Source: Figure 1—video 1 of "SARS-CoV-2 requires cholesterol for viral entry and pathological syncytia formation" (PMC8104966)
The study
The authors mix human cells carrying ACE2 with human cells carrying spike, and use microscopy to study spike-ACE2 binding and membrane fusion between cells, without using infectious virus for this part.

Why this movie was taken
It is part of the basic live-cell description of the co-culture. Two populations of U2OS (human osteosarcoma) cells, each stably expressing one tagged protein, are plated together: ACE2-mCherry (magenta) in one, spike-GFP (green; full-length spike according to the figure legend) in the other. Both are membrane proteins, so each colour reports where that protein is; overlap of the two appears whitish. No drug is mentioned. Single panel, live laser-scanning confocal imaging (60x oil objective, 37°C). The printed clock gives time since the start of imaging, read as minutes:seconds, from 00:00 to 18:45 (caption: 20 min time lapse); time since plating is not given. Scale bar 5 µm.

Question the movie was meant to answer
Where are ACE2 and spike located where the two kinds of cell face each other, and how does this change, if at all, over about 20 min?

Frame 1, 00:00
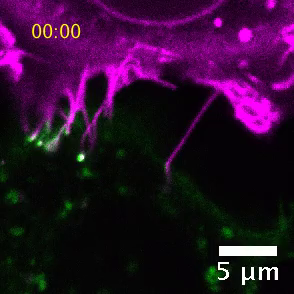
Two human cells face each other, one displaying ACE2 and the other the viral spike trimer that binds it. In infection, spike on the virion docks onto ACE2 and, once proteolytically primed, refolds to fuse viral and host membranes. Spike on a cell surface can do the same between cells, producing syncytia. The experiment asks where the two proteins gather at the contact, and whether binding proceeds to fusion.

The ACE2 cell carries its receptor on the plasma membrane, including folded, ruffle-like protrusions and slender filopodia-like processes. ACE2 also marks bright vesicles and a rim around the nucleus, probably the nuclear envelope and connected ER, where new membrane protein is made. The spike cell has a faint surface outline and scattered puncta, probably secretory or endosomal compartments.

Contact has already begun: a group of ACE2 processes reaches the spike cell, and the two proteins coincide in compact patches at their tips, consistent with trans-binding that traps both there. Another process, nearly 10 µm long, spans the cell-free gap and bends where it meets the spike cell's edge, with little spike enriched there. Elsewhere the labels remain largely separate, so the cells show no sign of wholesale fusion. A few pale spots within the spike cell's outline could be transferred ACE2 or overlying processes.

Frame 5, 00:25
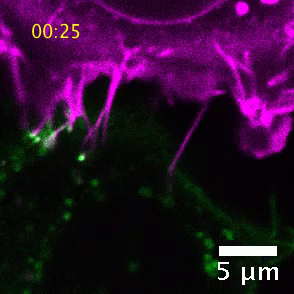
Within 25 s the ACE2 cell remodels its free edge while its attachments to the spike cell hold, which suggests that the contacts are anchored. The large ruffle opens into a broader, thin-walled fold reaching about 2 µm farther out, and a sheet of membrane advances beside it. That speed fits actin polymerisation, probably Arp2/3-driven, and the ruffling faces open space, so it needs no spike.

The mixed ACE2-spike patches at the process tips stay almost where they were, even as the processes behind them rearrange. Spike-ACE2 bonds probably pin the tips, although ordinary adhesion molecules could contribute. The lone bright patch is smaller, perhaps through internalisation or a slight focus shift. The long bridging process likewise keeps its far end at the spike cell while its base shifts by about 1 µm and its bend softens, so it behaves like a tethered, flexible filament. Spike puncta rearrange inside their cell, consistent with vesicle traffic. Neither label spreads into the other cell, so fusion is still not evident.

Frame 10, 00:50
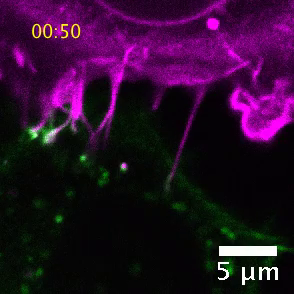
The ACE2 cell now draws back its free edge while its far attachments hold, and this puts the long bridging process under tension. The membrane sheet at its base retreats by about 1 µm and gains a smooth, ACE2-rich rim. The tip stays at the spike cell, and the bend in the shaft pulls straight. Its end now also carries a faint mixed ACE2-spike signal, which strengthens the case for receptor binding there, though a slight focus change could also reveal it. The big ruffle pulls in by about 1.5 µm and its wall thickens, as expected when ruffles fold back. A new short process projects nearby.

The mixed patches at the clustered tips persist with little movement. Within the spike cell's outline, a compact spot containing both proteins appears, apparently detached from any process. It may be ACE2-bearing membrane taken up with spike, or the tip of an out-of-plane process; one optical section cannot separate these. Neither label spreads between the cells, so there is still no sign of fusion.

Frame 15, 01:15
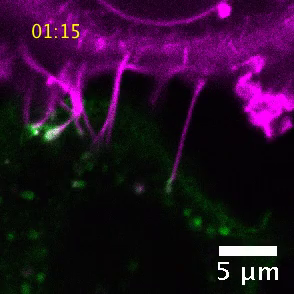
The ACE2 cell keeps folding back its free edge while its contacts with the spike cell stay in place. The big ruffle crumples from a thin-walled loop into a dense, creased mass, probably as its actin support disassembles and membrane piles up. The smooth-rimmed sheet also retreats by up to about 1 µm. Above the clustered contacts, a veil of membrane thins to separate strands meeting at an ACE2-rich node, resembling retraction fibres left where tips are held.

The mixed ACE2-spike patches at those tips move by only a fraction of a micrometre. The long process also keeps its tip and length, and spike on its end nearly doubles within 25 s, making sustained receptor capture likelier than a passing focus change.

Inside the spike cell, the compact double-labelled spot is gone from its former place, and a dimmer one lies about 2.4 µm deeper. If they are the same, its speed, about 0.1 µm/s, suits a transported vesicle better than an anchored tip. The labels still do not spread between cells.

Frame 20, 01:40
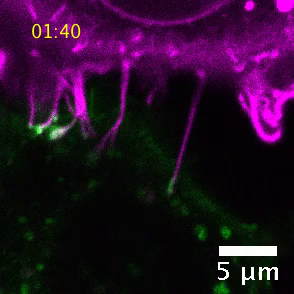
The ACE2 cell unfolds its collapsed ruffle again while its grip on the spike cell holds. The creased mass becomes a smooth, cup-shaped fold with membrane tucked inside, yet its tip gains almost no ground. The earlier collapse was therefore not a lasting retraction; probably actin is rebuilding the fold, and the cup may enclose fluid as in macropinocytosis, though no closure is visible.

At the clustered contacts, a slanting ACE2 strand disappears and the remaining bundle stands more upright, while a neighbouring process bends sharply above its forked tip. The two mixed patches shift together by about 0.5 µm, keeping their spacing, as if the spike-cell surface holding them moves slightly. The long process stays straight and keeps its mixed tip as its base draws back about 0.7 µm.

A thin spike-bearing line appears beside the bundle, perhaps a filopodium of the spike cell itself. A possible successor to the double-labelled internal spot lies about 1 µm away, dimmer and more diffuse, so its tracking is uncertain. Fusion is still not evident.

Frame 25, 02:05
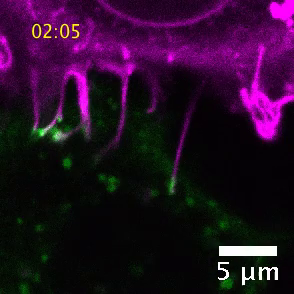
The ACE2 cell redraws the membrane between its anchored contacts as if under tension. The inner slanting strand is no longer visible, and a smooth arch now joins two neighbouring processes. Such concave edges are typical of membrane stretched between fixed points. The mixed ACE2-spike patches below shift by only about 0.3 µm, although one becomes more compact. The adjacent process loses its sharp bend and visible fork.

The long process keeps its mixed tip nearly fixed, and spike there is now brighter along the last 1.5 µm or so. This fits continued capture of spike by ACE2, although focus could contribute. Its base fades, probably by leaving the optical section.

The free ruffle crumples again into a creased mass, so its unfolding was brief. A straight, ACE2-rich ridge or process about 4 µm long now runs from it back over the cell body.

Spike vesicles redistribute, but the faint double-labelled spot stays put, weakening the earlier case for directed transport. The thin spike line has vanished, so its identity as a filopodium remains unsettled. Neither label spreads between the cells.

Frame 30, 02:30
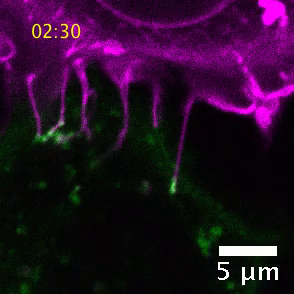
The ACE2 cell spreads membrane back into the space between its ruffle and the long process, while its grip on the spike cell holds. A sheet with an ACE2-rich rim now joins the two, its edge up to about 1.5 µm farther out. Actin-driven protrusion would suit this, though some of the sheet may have re-entered focus. The long process is again visibly continuous with the cell, so its faded base was not detachment. The ruffle shrinks to a compact knot, and the ridge behind it now points in a different direction.

At the clustered contacts, the arch is gone and the processes stand apart, one thinner, so that membrane bridge was short-lived. Beneath them the two mixed patches now form a nearly continuous but dimmer band, with about a third less bright spike than 25 s earlier. Complexes spreading out, or a slight focus shift, would explain this better than gathering. A short hooked process farther along straightens and reaches about 1 µm closer to the spike cell, without clear spike enrichment at its tip.

The long process keeps its tip, and spike there grows by about 30%, supporting stable binding and continued capture. Spike vesicles regroup, the faint double-labelled spot moves about 0.9 µm, and fusion remains unseen.

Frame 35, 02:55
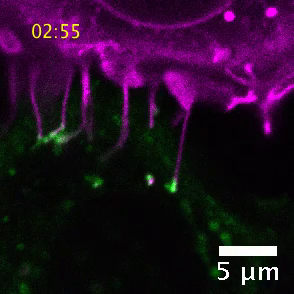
The ACE2 cell pushes thick membrane to the base of its long process, while the far tip stays on the spike cell. A dense, ACE2-rich wedge about 3 µm long forms there, shifting the junction with the shaft nearly 1 µm toward the spike cell. This is probably actin-driven folding or protrusion, though membrane entering focus could contribute. At the tip, the spike patch brightens and broadens sideways, as if the contact is recruiting more spike than the tip alone covers.

At the clustered contacts, the mixed band persists and now curves up to meet a third process, so the shared contact may be widening. The curved process beside the cluster keeps the faint mixed end it has carried for over a minute. On the short process that had just straightened, spike now brightens beside the shaft, perhaps the start of capture there.

The rim of the free sheet breaks up and the ruffle knot becomes a thin projection with a bulbous tip. The internal double-labelled spot sharpens and brightens about 0.7 µm away, its two labels slightly offset; refocusing may explain this. Fusion remains unseen.

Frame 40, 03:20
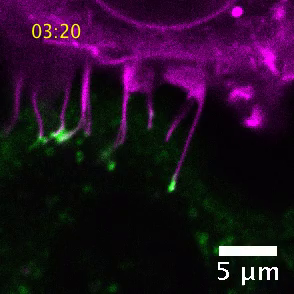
The ACE2 cell adds a second probe beside its long process while the spike cell begins to spread toward it. The faint stub at the shared base now appears as a process about 4 µm long, its tip roughly 1.5 µm nearer the spike cell. Filopodial actin growth could do this, though part may have entered focus. Its tip shows no clear spike enrichment, so reaching the spike cell's margin has not yet produced visible capture. That margin, almost still for the first 2.5 min, moves about 0.5 to 1 µm into the gap within 25 s, as a spreading lamella would.

The long process's base shifts about 1 µm sideways, yet its spike-rich tip stays put and the shaft lengthens and tilts, as expected of an anchored tether. Spike there becomes compact again with its total unchanged. In the clustered contacts, mixed signal brightens and concentrates beneath one process, probably as complexes gather. The curved process's faint end broadens into a diffuse mixed patch beside a spike vesicle, probably partly out of focus. The short process gains a mixed patch on its shaft.

Between processes, the thick folds flatten into a concave rim, while the free ruffle breaks into separate knots. The internal double-labelled spot is almost lost, by transport or defocus. Fusion remains unseen.

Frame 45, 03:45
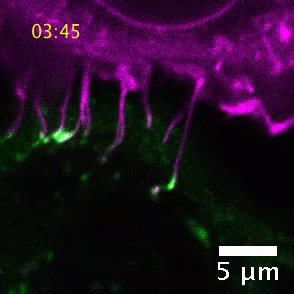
The spike cell now spreads into the cell-free gap while the ACE2 cell keeps or strengthens its grips. The spike-bearing margin moves about 1 µm farther out within 25 s, probably by actin-driven protrusion, so more of the long process overlaps the spike cell. The mixed patch on the short process brightens and lies nearer its tip, a process at the far edge of the cluster meets a spike-rich line, and the main mixed patch grows brighter. The curved process's thin mixed end is sharp again almost where it lay 50 s earlier, so its recent blur was probably a focus change, not loss and recapture.

At the long process, the wedge at the base thins and draws back about 1 µm, yet the spike-rich tip barely moves. A double-labelled spot brightens about 1.3 µm to one side of it. This lies within about 1 µm of the internal double-labelled spot last seen clearly at 02:55, with a faint ACE2 trace there in between, so it is probably the same compartment returning to focus. The second probe still captures no clear spike.

On the free side, the ruffle's separate knots give way to one continuous, thick rim, probably the same fold rebuilding. Neither label spreads between the cells.

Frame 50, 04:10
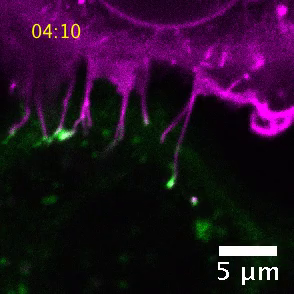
The spike cell's double-labelled spot now behaves like a mobile compartment. It is gone from its place beside the long process's tip, and a similarly compact spot lies about 3.4 µm away on the tip's other side. If they are the same, it averaged about 0.14 µm/s, compatible with motor-driven transport of internalised ACE2-spike membrane. The spike-rich tip barely moves, so the spot is not part of that tip, though it could be a different compartment entering focus.

The long process kinks where a faint mixed spot appears on its shaft, perhaps a second binding site. The second probe holds position without clear spike capture. On the shorter process beside it, spike brightens further and is now compact at the tip. The curved process keeps a thinner, dimmer mixed end, so that contact persists or drifts slightly from focus. The main patch persists.

Between anchored processes, the ACE2 cell spreads a concave web of membrane. Its free ruffle curls into thick-walled loops, possibly macropinocytic, though sealing cannot be judged. Fusion remains unseen.

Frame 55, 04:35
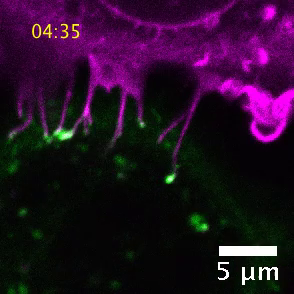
The double-labelled compartment in the spike cell seems to travel on and meet another compartment. It leaves its place beyond the long process, and a compact mixed spot now abuts a larger spike-rich body about 2.5 µm deeper. At about 0.1 µm/s this supports active transport. It probably marks endosomes docking, but identity across a 25 s gap is uncertain and mixing of their contents cannot be judged.

The long process keeps its spike-rich tip within about 0.4 µm while its base shifts and its shaft smooths. The faint mixed spot on the shaft is gone, so the second binding site suggested earlier was transient at best. The shorter process also keeps a mixed tip, and the main patch persists, whereas the second probe still captures no clear spike.

Behind these grips, the ACE2 cell extends its web to join three process bases, with small spikes on its edge, probably actin-driven. The free ruffle folds into a dense mass with one open loop. Fusion remains unseen.

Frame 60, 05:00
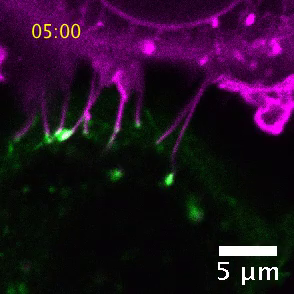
The ACE2 cell pulls back the membrane at the base of its two long probes, and both hold at their far ends. Their shared base retreats about 1.2 µm and the shafts now separate almost down to it, yet both tips move less than about 0.3 µm. The long process still ends in spike-rich signal. The second probe therefore seems anchored too. Spike at its end is only slightly raised, so sparse spike binding or ordinary adhesion may hold it.

In the web, the small edge spikes disappear and one process becomes kinked and ACE2-rich along its upper shaft, probably as slack membrane gathers there. Its pale mixed end is clearer, and the main patch persists.

In the spike cell, the mixed spot and larger body shift together by about 1 µm back toward the contact, supporting docking; the spot's dimming could be mixing or defocus. A second double-labelled body brightens below the clustered contacts. The free ruffle retreats slightly and now forms a complete ring in this section, a possible macropinocytic cup, though sealing remains undetermined. Fusion remains unseen.

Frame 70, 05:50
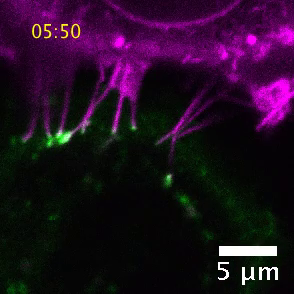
The ACE2 cell rebuilds the membrane behind its two long probes while both hold the spike cell. The thick rim between their base and the ruffle is lost first, giving way to a thinner web. Fine strands then run from the ruffle side to the probes, and a third process meets them where they cross. The long process's visible base shifts nearly 2 µm toward the ruffle and its shaft bends at that crossing, yet its spike-bearing tip barely moves. Spike there dims by at least 40% by 05:50, through spreading, loss or defocus, so the anchor holds while its spike content changes. Probably a retracting sheet left strands tethered, although new filopodia or a focus change could contribute.

The ruffle's ring folds inward, then collapses into a knot with a pointed projection. No separated vesicle is visible, so macropinocytic uptake gains no support.

In the cluster, the kinked process straightens and the main mixed patch persists. Inside the spike cell, the spike-rich body and its pale double-labelled partner stay put, then shift about 1 µm toward the contact. They now look more distinct, which argues against mixing of their contents. Fusion remains unseen.

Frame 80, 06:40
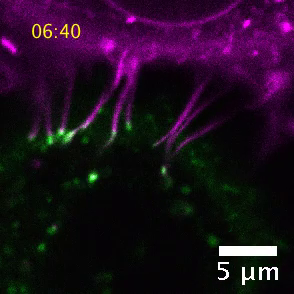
The spike cell carries receptor-spike cargo in a compartment near the contact as its margin creeps further into the gap. A bright compartment with spike and ACE2 appears just beyond the mixed end of one clustered process, then lies about 1.3 µm deeper 25 s later. That inward path, averaging 0.05 µm/s, would suit an endosome formed at the contact, but no budding is visible. A similar double-labelled body lay within about 1.3 µm of the same place at 05:00, so this is as likely an existing compartment returning to focus. The deeper spike-rich body and its partner dim and separate, further weakening the case for mixing.

The long process's tip holds at first, then shifts about 0.9 µm back toward the ACE2 cell, leaving faint spike signal behind. The spike cell's margin moves about 0.5 µm the same way, so the anchor may be partly carried by the spike cell as well as slipping or being dragged. It is not fully released. Its neighbours now converge nearer the spike cell.

The ACE2 cell also loses the web between clustered processes, exposing separate shafts, while their mixed tips persist. Its ruffle fades into a diffuse veil, through flattening or defocus. Fusion remains unseen.

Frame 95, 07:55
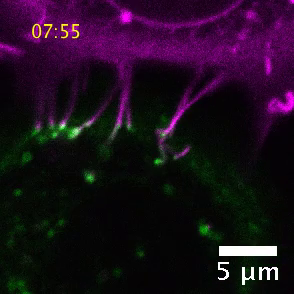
The spike cell and its spike-rich anchor on the long process both move toward the ACE2 cell, each by roughly 1 µm. The anchor may therefore be riding on a spreading spike cell, although slippage or pulling by the ACE2 process would look similar. Spike in the anchor brightens, then falls again, and a thin, kinked ACE2 strand still leads to it. The other two shafts join along their lower length, and their shared end draws back about 1 µm and becomes mixed.

The third long process loses its visible upper shaft, leaving a segment about 3.4 µm long that bends and shortens to about 1.5 µm within the next 50 s. Its upper end may have snapped from the ACE2 cell and recoiled, or the shaft left the optical section. At 07:55 a fine strand still joins the segment's lower end to the kinked process, so it has not been shed onto the spike cell.

The clustered mixed tips persist. Below them, the double-labelled compartment fades at 07:05 but reappears within about 0.6 µm of its earlier place, as a lasting internal body would. A deeper spike compartment brightens and moves about 2 µm with ACE2 beside it, possibly an endosome. The ruffle re-forms as a ring, then opens into a curled fold, so sealed uptake gains no support. Fusion remains unseen.

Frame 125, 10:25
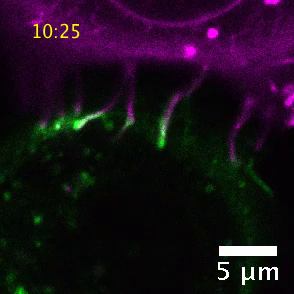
The spike cell and ACE2 cell now share longer contacts, with both proteins along the processes rather than mainly at their tips. On the long process, faint spike signal first lies alongside the shaft, and the lower 4 µm or so then becomes a mixed rod ending in dense spike. One cluster process likewise acquires a mixed stretch about 2.5 µm long. Meanwhile the spike cell's margin advances about 2 µm across the gap, while the ACE2 cell's edge hardly moves. The spike cell's membrane is probably zippering along ACE2 membrane as it spreads and bonds form; local fusion letting spike diffuse into the process is an alternative, but neither label spreads into the opposite cell body.

The short segment of the third process stays joined to the kinked strand, gains spike at its end and is drawn in by 10:00. The two shafts merge, and the anchor shifts about 1.7 µm toward the ACE2 cell. The spike cell's advance is enough to account for this, so pulling need not be invoked.

Near the ruffle, a membrane veil narrows into a new process that reaches the spike cell but captures little spike. Beside it appears a thin spike-bearing line about 3 µm long, possibly the spike cell's own filopodium.

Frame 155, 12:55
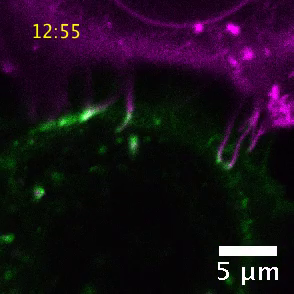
The spike cell now appears to be taking in the end of the long ACE2 process, with its bound spike. The shaft fades from the ACE2 cell side, the mixed rod shortens and breaks into beads, and by the end a compact body about 1.5 µm long, carrying both proteins, lies within the spike cell about 2.4 µm from the old tip. The mixed end can be followed throughout in steps of less than 1 µm, and ACE2 stays with it. Zippering followed by scission and engulfment would explain this better than simple release, which would not carry ACE2 along, but scission itself is not resolved and the shaft could have left the section. Another internal body ends with ACE2 largely inside a spike-bearing rim, as expected of an endosome holding engulfed ACE2 membrane.

Near the ruffle, a second process reaches the spike cell beside the first, and both tips become mixed, so new contacts still capture spike. A third follows as the ruffle swells, closes into a ring, then crumples. In the cluster, patches that had nearly joined at the start even out into a spike-rich band along the contact, with ACE2 mainly at one end. The spike cell's margin moves out another 1 µm or so, then stops by about 11:40. Whole-cell fusion remains unseen.

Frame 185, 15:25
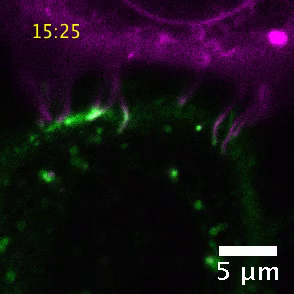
The spike cell probably keeps the engulfed process fragment as an endosome. The double-labelled rod turns, becomes two-lobed, then rounds up deeper in the cytoplasm. A likely successor ends about 4 µm from the start and is more spike-rich, although similar vesicles appear around it and identity is uncertain. In the other internal body, spike partly rings ACE2 at 14:10 but ACE2 lies to one side at 14:35 and 15:25, so an engulfed core is possible but not settled.

The clustered contact holds its spike-rich band while further ACE2 processes reach its far end. Another process comes into view in the gap between contacts, and its tip stays at the spike cell's edge with only faint mixing. From 14:10 a compact spot carrying both proteins sits near the spike cell's surface between these contacts and barely moves, perhaps the bound tip of an out-of-plane process or a docked vesicle.

Contacts near the ruffle are less stable. They lose their bright spike patches between 13:45 and 14:10, then shorten by about 1.5 µm. Meanwhile the ruffle collapses through rod-like folds into a dim veil, and the spike cell's free margin nearby withdraws by nearly 3 µm. Whole-cell fusion remains unseen.

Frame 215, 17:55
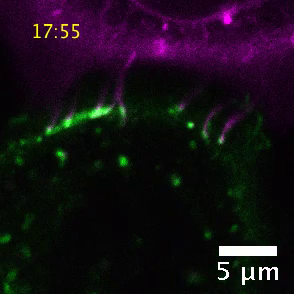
The spike cell now probably reaches toward ACE2 with its own protrusions. From 16:15 a spike-bearing rod about 1.5 µm long, with no visible ACE2, stands beside the process in the gap. By 17:30 it leans onto that process, then shortens into a spike patch abutting its mixed tip, as expected if ACE2 captured a spike-cell filopodium. A second spike line closes in along an ACE2 shaft near the ruffle site, arches over its upper part at 17:05, then fades there. Side-by-side binding explains this better than fusion letting spike diffuse into the shaft.

Both processes near the ruffle site regain spike at their tips, so the earlier loss was reversible, and both tips draw back about 1 µm with their contacts held. The clustered band remains about 6 µm long, with mixed spots where ACE2 processes meet it, consistent with stable bound patches.

A double-labelled internal body looks ring-like at 16:40, but its later identity is uncertain. Whole-cell fusion remains unseen.

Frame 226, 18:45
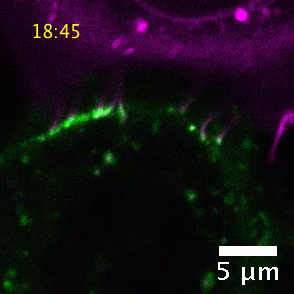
The two cells end the movie joined by stable spike-ACE2 contacts, with no sign of whole-cell fusion. The clustered spike band keeps its shape, and the mixed patches where ACE2 processes meet it barely move, although several shafts behind them dim, probably by thinning or leaving the section. Both tips near the ruffle site also hold while one shaft thins, so bound complexes seem to outlast changes in the membrane behind them. The process in the gap keeps a fainter mixed tip.

The ACE2 cell still probes elsewhere: an ACE2-rich fold with a process about 4.5 µm long appears beside the spike cell's free margin, where only a diffuse veil was visible at 18:20. Its tip shows no spike enrichment, suggesting that capture has not yet occurred.

Inside the spike cell, a double-labelled body may travel about 4 µm parallel to the contact, compatible with endosome transport, though identity is uncertain. Each label remains largely with its own cell, but small fusion pores cannot be excluded.

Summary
ACE2 cells carry their receptor on thin, mobile membrane processes, and spike on a facing cell binds it and gathers where they touch. At 00:00 a cluster of ACE2 processes already ended in mixed patches, and a process nearly 10 µm long had reached the spike cell with little spike at its tip. Spike there rose roughly eightfold by 02:55, then stayed high until about 05:25, while the ACE2 membrane behind it ruffled and folded, probably through actin. From about 02:30 the spike cell spread roughly 7 µm across the gap, stopping near 11:40, while the ACE2 cell's edge hardly moved. The long process's anchor moved the same way, mixed signal spread along several µm of its shaft (by 10:25), and its end appeared to enter the spike cell (by 12:55, probable). The clustered patches became a spike-rich band roughly 6 µm long that persisted to 18:45. Newer processes also gained mixed tips. Some contacts lost spike for a few minutes and regained it. Whole-cell fusion was never seen.

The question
The movie answers this partly. ACE2 lies along processes and on ruffles; spike is faint on the opposing surface, concentrated at process tips, and present in vesicles. The two coincide mainly in compact patches at the tips (00:00, 04:10, 07:55). Over about 19 min, spike accumulates at a formerly spike-poor tip, and cluster patches become a continuous band holding about 50% more bright spike than at 00:00. Patches outlast large changes in the membrane behind them; in other spike-ACE2 co-cultures, clustered ACE2 at contacts is almost immobile (PMC10507024). Neither label rises in the opposite cell body. That is not evidence against later fusion: in the companion two-hour movie, ACE2 spread over the spike cell only about 45 min after a mixed contact was visible. One optical section leaves focus changes and contact shape uncertain, and small fusion pores cannot be excluded. ACE2 signal in its own cell body falls to about a third, probably by bleaching, so late ACE2 is underestimated. There is no control showing that accumulation needs binding.

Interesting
1. Double-labelled bodies persist inside the spike cell. One can be followed with brief gaps from 00:50 to about 06:15, and the end of the long process moves inward in small steps (10:25–12:55). The spike cell may bite off and engulf ACE2 membrane with bound spike, a form of trogocytosis. Confidence is moderate that ACE2 is inside, low on the mechanism, as scission is not resolved. Test with fast volumetric imaging, endosome markers and dynamin or actin inhibition.

2. In the final band spike is continuous, whereas ACE2 sits at discrete spots. Spike may cluster laterally beyond the receptor-bound spots, or the band may be a fold of spike-cell membrane. I trust this pattern but not the apparent excess of spike, because the ACE2 label has faded; relative to its cell body, ACE2 in the band is not reduced. Test with a neutral membrane marker, bleach-corrected super-resolution imaging, photobleaching recovery and a binding-deficient spike.

3. The gap beyond the cluster narrows because the spike cell spreads toward ACE2, fastest at 02:55–03:45 (about 1.6 µm in 50 s) and again around 08:20–08:45. The spread is well supported; whether ACE2 contact triggers it, or ACE2 processes pull it, is a guess. Test by laser-cutting single processes for recoil, inhibiting Arp2/3 or myosin II, and blocking binding with soluble ACE2.

